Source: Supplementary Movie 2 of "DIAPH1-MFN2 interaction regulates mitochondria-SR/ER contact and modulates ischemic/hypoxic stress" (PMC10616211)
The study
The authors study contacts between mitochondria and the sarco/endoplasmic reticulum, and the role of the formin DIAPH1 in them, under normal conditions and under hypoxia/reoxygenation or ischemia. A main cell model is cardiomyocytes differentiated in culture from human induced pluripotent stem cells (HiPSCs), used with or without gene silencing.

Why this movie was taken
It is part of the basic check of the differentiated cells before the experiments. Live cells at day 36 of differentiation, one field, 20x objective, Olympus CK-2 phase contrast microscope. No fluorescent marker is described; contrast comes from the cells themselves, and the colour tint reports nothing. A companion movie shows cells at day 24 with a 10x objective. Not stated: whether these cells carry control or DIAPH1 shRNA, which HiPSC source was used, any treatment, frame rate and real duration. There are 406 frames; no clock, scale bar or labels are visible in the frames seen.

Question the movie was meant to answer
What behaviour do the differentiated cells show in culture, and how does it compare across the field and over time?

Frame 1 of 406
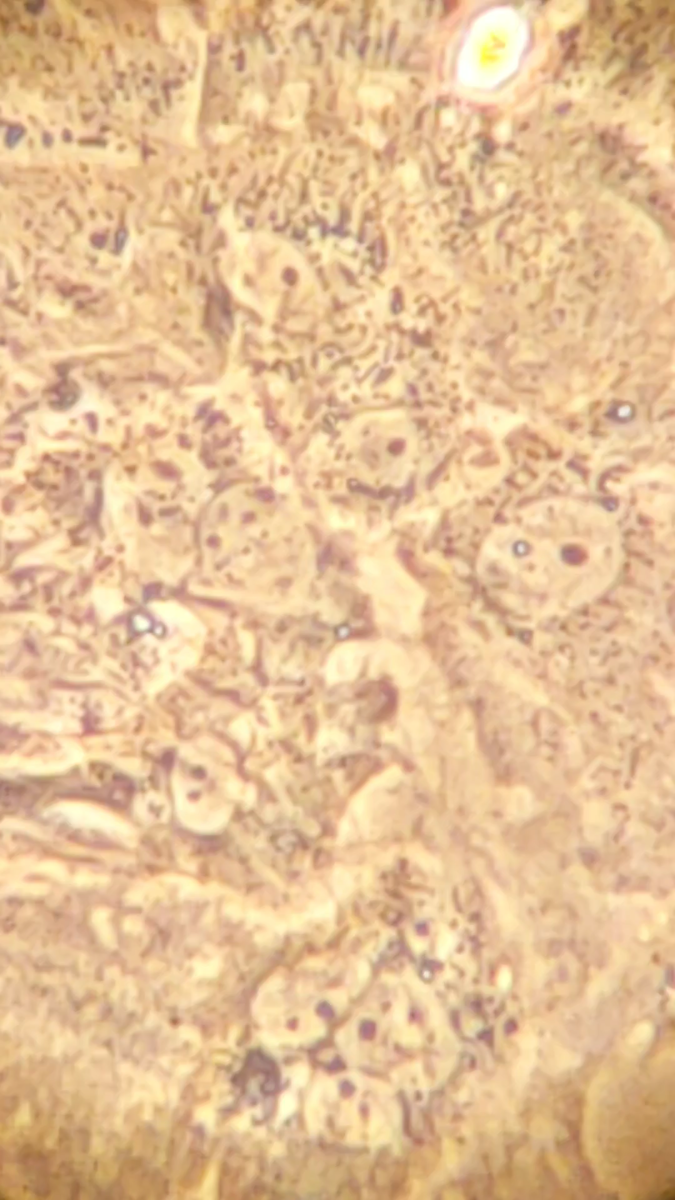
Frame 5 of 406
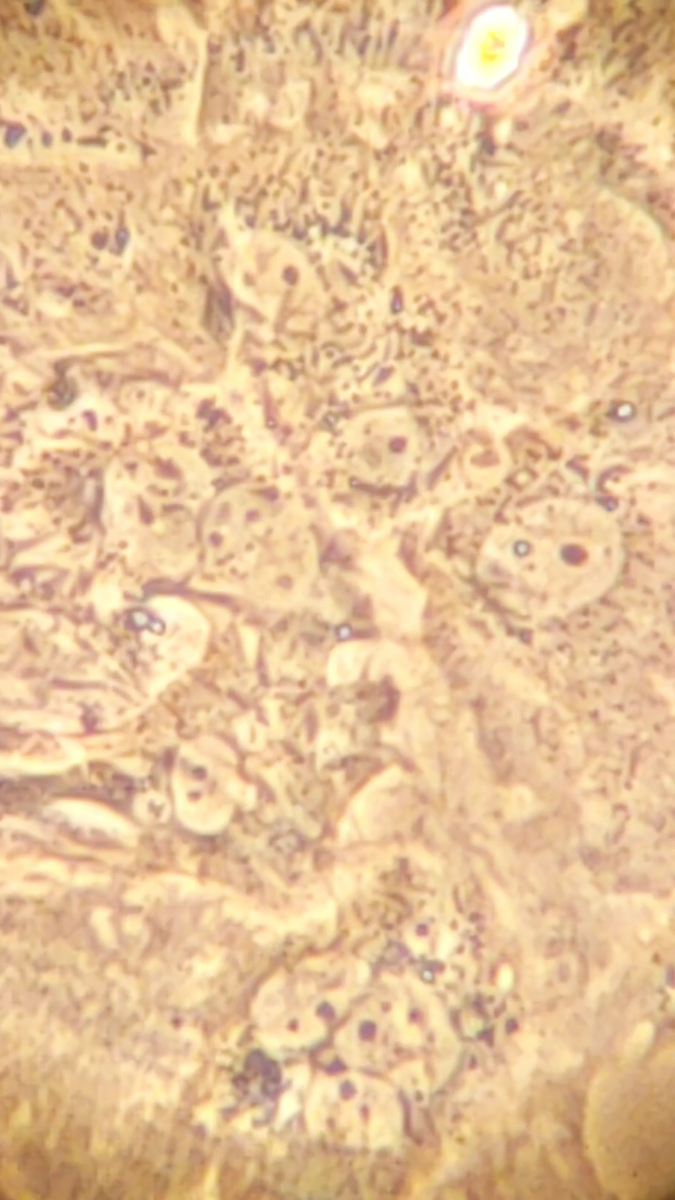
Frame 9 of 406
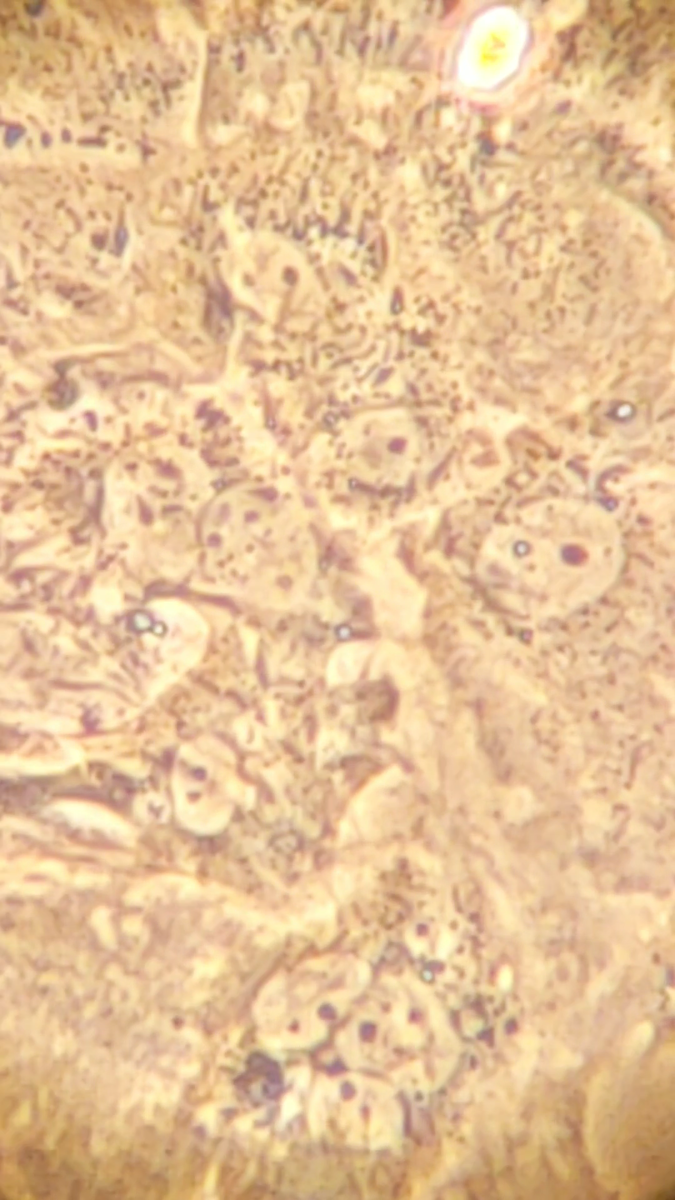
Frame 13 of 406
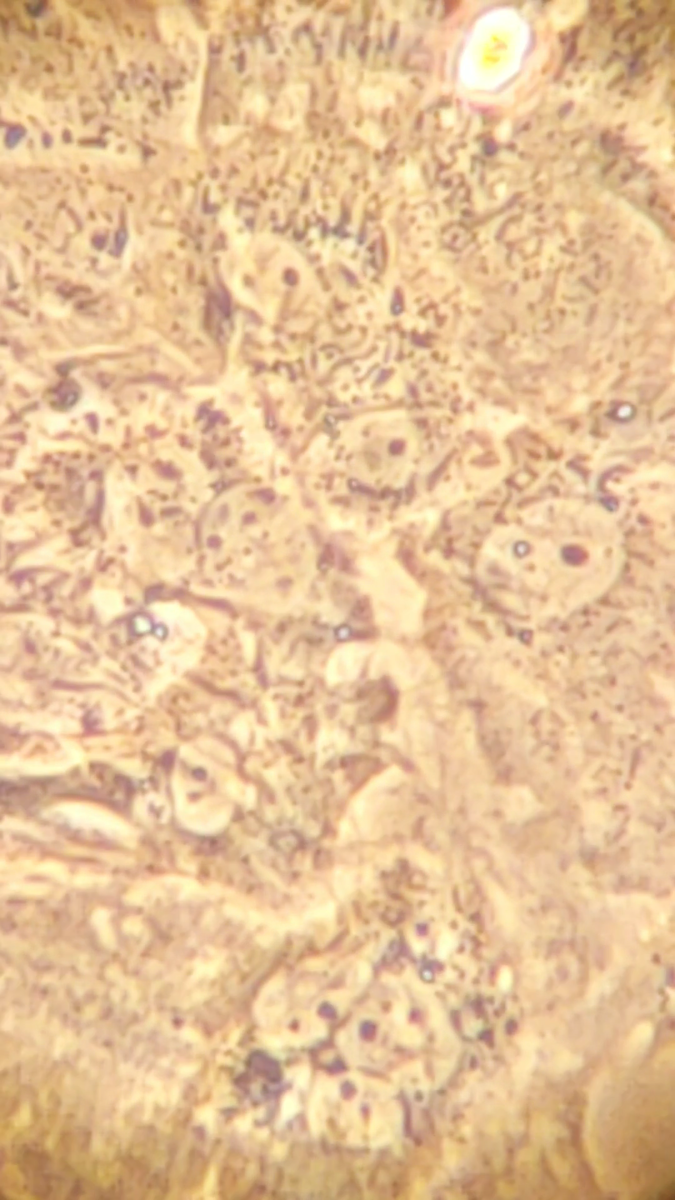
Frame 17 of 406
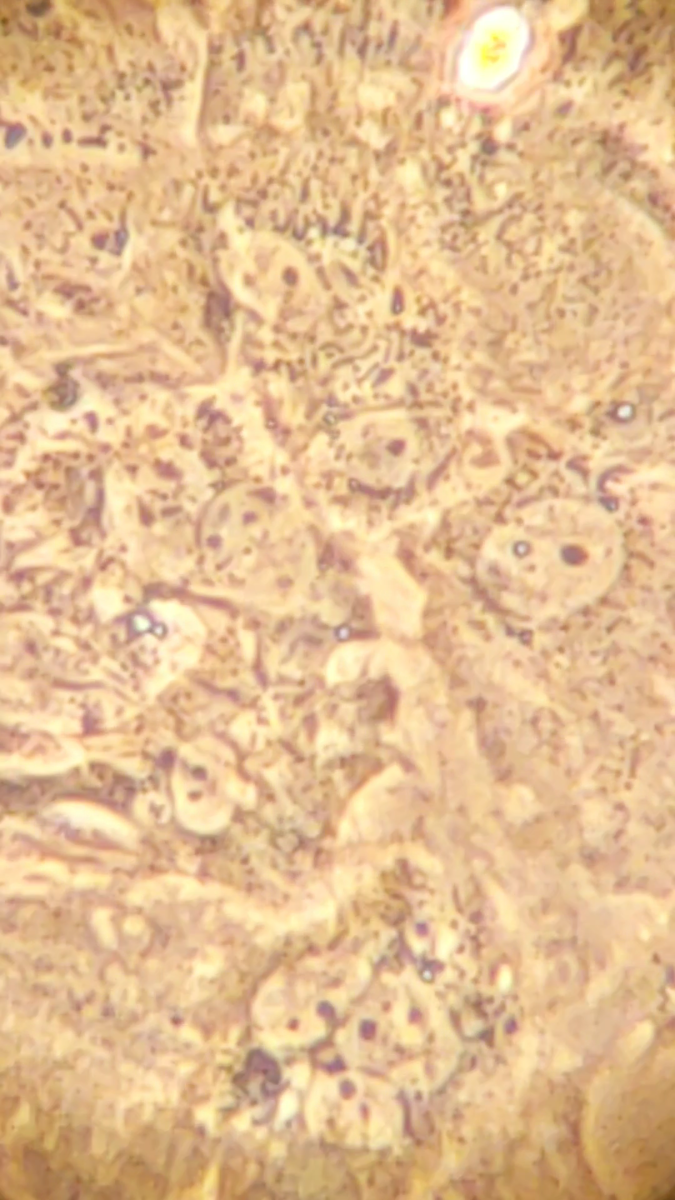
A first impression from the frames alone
The pale cell switches between an angular, slack outline and a smooth, loaded curve on every beat, and its shape does not track patch displacement in proportion. Seen: the outline is angular or kinked in slack frames (17, 81, 160, 223, 352) and smoothly rounded near peaks (70, 151, 232, 325, 359, 406). The notes add that it rounds only late in the outward stroke, and that in the last full beat it loses the curve by frame 394, when the patch is only halfway back. Inference: a soft membrane or thin cell that buckles when slack and is pulled taut above a threshold strain would behave this way, as would a fluid-filled space or gap bounded by the sheet. A myocyte shortening by itself would be expected to get smaller, not larger. If the edge buckles, its position is a built-in strain gauge for its neighbours.

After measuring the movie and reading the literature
A pale patch stretched by its beating neighbours
In one film of a beating sheet of lab-grown human heart cells, one pale cell-like area grew on every beat that could be measured (20 of 20) while nearby tissue moved apart, and why its outline also looks more angular at rest is not settled.

One caution comes first: the corner of the pale patch, the heart of the first reader's claim, is visible to the eye but is not securely measured. One edge detector finds a 10.6° change per beat; a different one finds none or a small opposite change. Also, everything here concerns one patch in one movie, with no label to say what the patch is.

What holds is the stretch. The sheet beats every 16 frames. In all 20 beats with usable frames the patch is larger at the outward peak. The size of the fan-shaped area gain, 24%, includes some upward shift, but the texture inside the patch independently expands by about 10% across and 6% along. Two static nuclei change by 1% or less. A displacement map of the whole field has one sizeable dilating area, and it is this patch; tissue to its upper left and upper right moves apart at peak. The simplest reading is a soft, passive area pulled by contracting neighbours. Passivity is inferred; a fluid-filled space is not ruled out.

The reader said that shape does not follow displacement in proportion. Area does follow tissue to the right almost linearly (R² 0.996 adjacent, 0.97 farther), though the adjacent patch touches the outline. Against tissue above, it loops with a lag of about one frame. The two sides are out of step: the upper edge leads the right edge in 22 of 24 beats, by a median of 1.4 frames. So the loop depends on which neighbour serves as the ruler.

I first thought that this lag also made the corner. The test went against it: adding lags improves the outline fit but not the corner angle, and at outward onset the angle is lower than the lag model predicts. With the path-following detector the corner looks switch-like, which favours the reader's slack-then-taut idea, and some knot tests agree; others do not, and the second detector shows no switch. The cause of the corner is open. The reader's timing is not supported: in 13 of 17 beats the corner has already mostly opened at the start of the outward stroke, and in 13 of 15 the patch is still mostly round halfway back, with the same detector caveat.

The companion movie beats but is too coarse to test this. The source paper uses the film only to state synchronized beating; none of its seven main figures shows motion in culture. Stretch of weaker cells by stronger neighbours in such sheets is already modelled in PMC9299844 and suggested in PMC7511828. What is left is a measured single-patch example.

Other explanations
1. Edge that is slack and kinked at rest and pulled taut (as the cause of the corner; about 25%). For: with the path detector the angle is switch-like, about 44-46° through most of the beat and 54-55° only when slack; RMS against the adjacent patch and angle against the nucleus favour a knot (delta-BIC 40 and 45); the lag model fails to explain the switch. Against: the switch is absent with centroid detectors; area needs no knot (delta-BIC -1.2); angle against the adjacent patch and both shape measures against the farther patch do not favour one (-0.3, -5.8, -8.1); the corner opens and closes at different areas. It can coexist with passive stretch.
2. Fluid-filled space or gap instead of a cell (about 30%, also compatible with passive stretch). For: pale, nearly featureless, dilates easily. Against: interior specks deform with it (cc at least 0.95). Untested.
3. A myocyte contracting out of step (about 5%). Against: it grows in both axes while its neighbour shortens.
4. Focus or height change as the main cause (about 7%). For: granule shrinks and dims, local sharpness falls about 10%. Against: static nuclei keep size and sharpness.
5. Detector or texture artefact as the source of the corner-angle number (about 35%): a check. The visual impression in phase averages argues against it being the whole story.
6. Compression: unlikely, since its period is 30 frames against a 16-frame beat.

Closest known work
Nearest, opened by passages: PMC9299844. hiPSC-CM monolayers on rigid surfaces move heterogeneously; its model has cells with more calcium shorten while 'adjacent cells with lower [Ca2+]i are stretched'. Same: within-beat stretch of weak areas and regional delay. What is left as new: only a measured single-patch example (about 10% by 6%) and its outline.
PMC7511828, opened by passages: motion vectors show contraction from several sites; the centre of the sheet 'may be passively stretched'. Differs in being sheet scale.
PMC11175506, listing only: cell outlines go from tensed to folded in Drosophila histoblasts; a developmental lead for outline buckling.
PMC3984432, listing only: label-free tracking of single hiPSC-CM beating.

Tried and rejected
My earlier claim that edge timing makes the corner: fails its model test. Corner angle with centroid detectors: effect vanishes or reverses. Knot tests for a threshold: mixed. Closed-polygon area using the small granule: finder jumped to another spot in 15 of 16 phases, discarded. Failed library argument, redone in a check. Day-24 movie: not resolvable. Single-frame corner readings: too noisy.

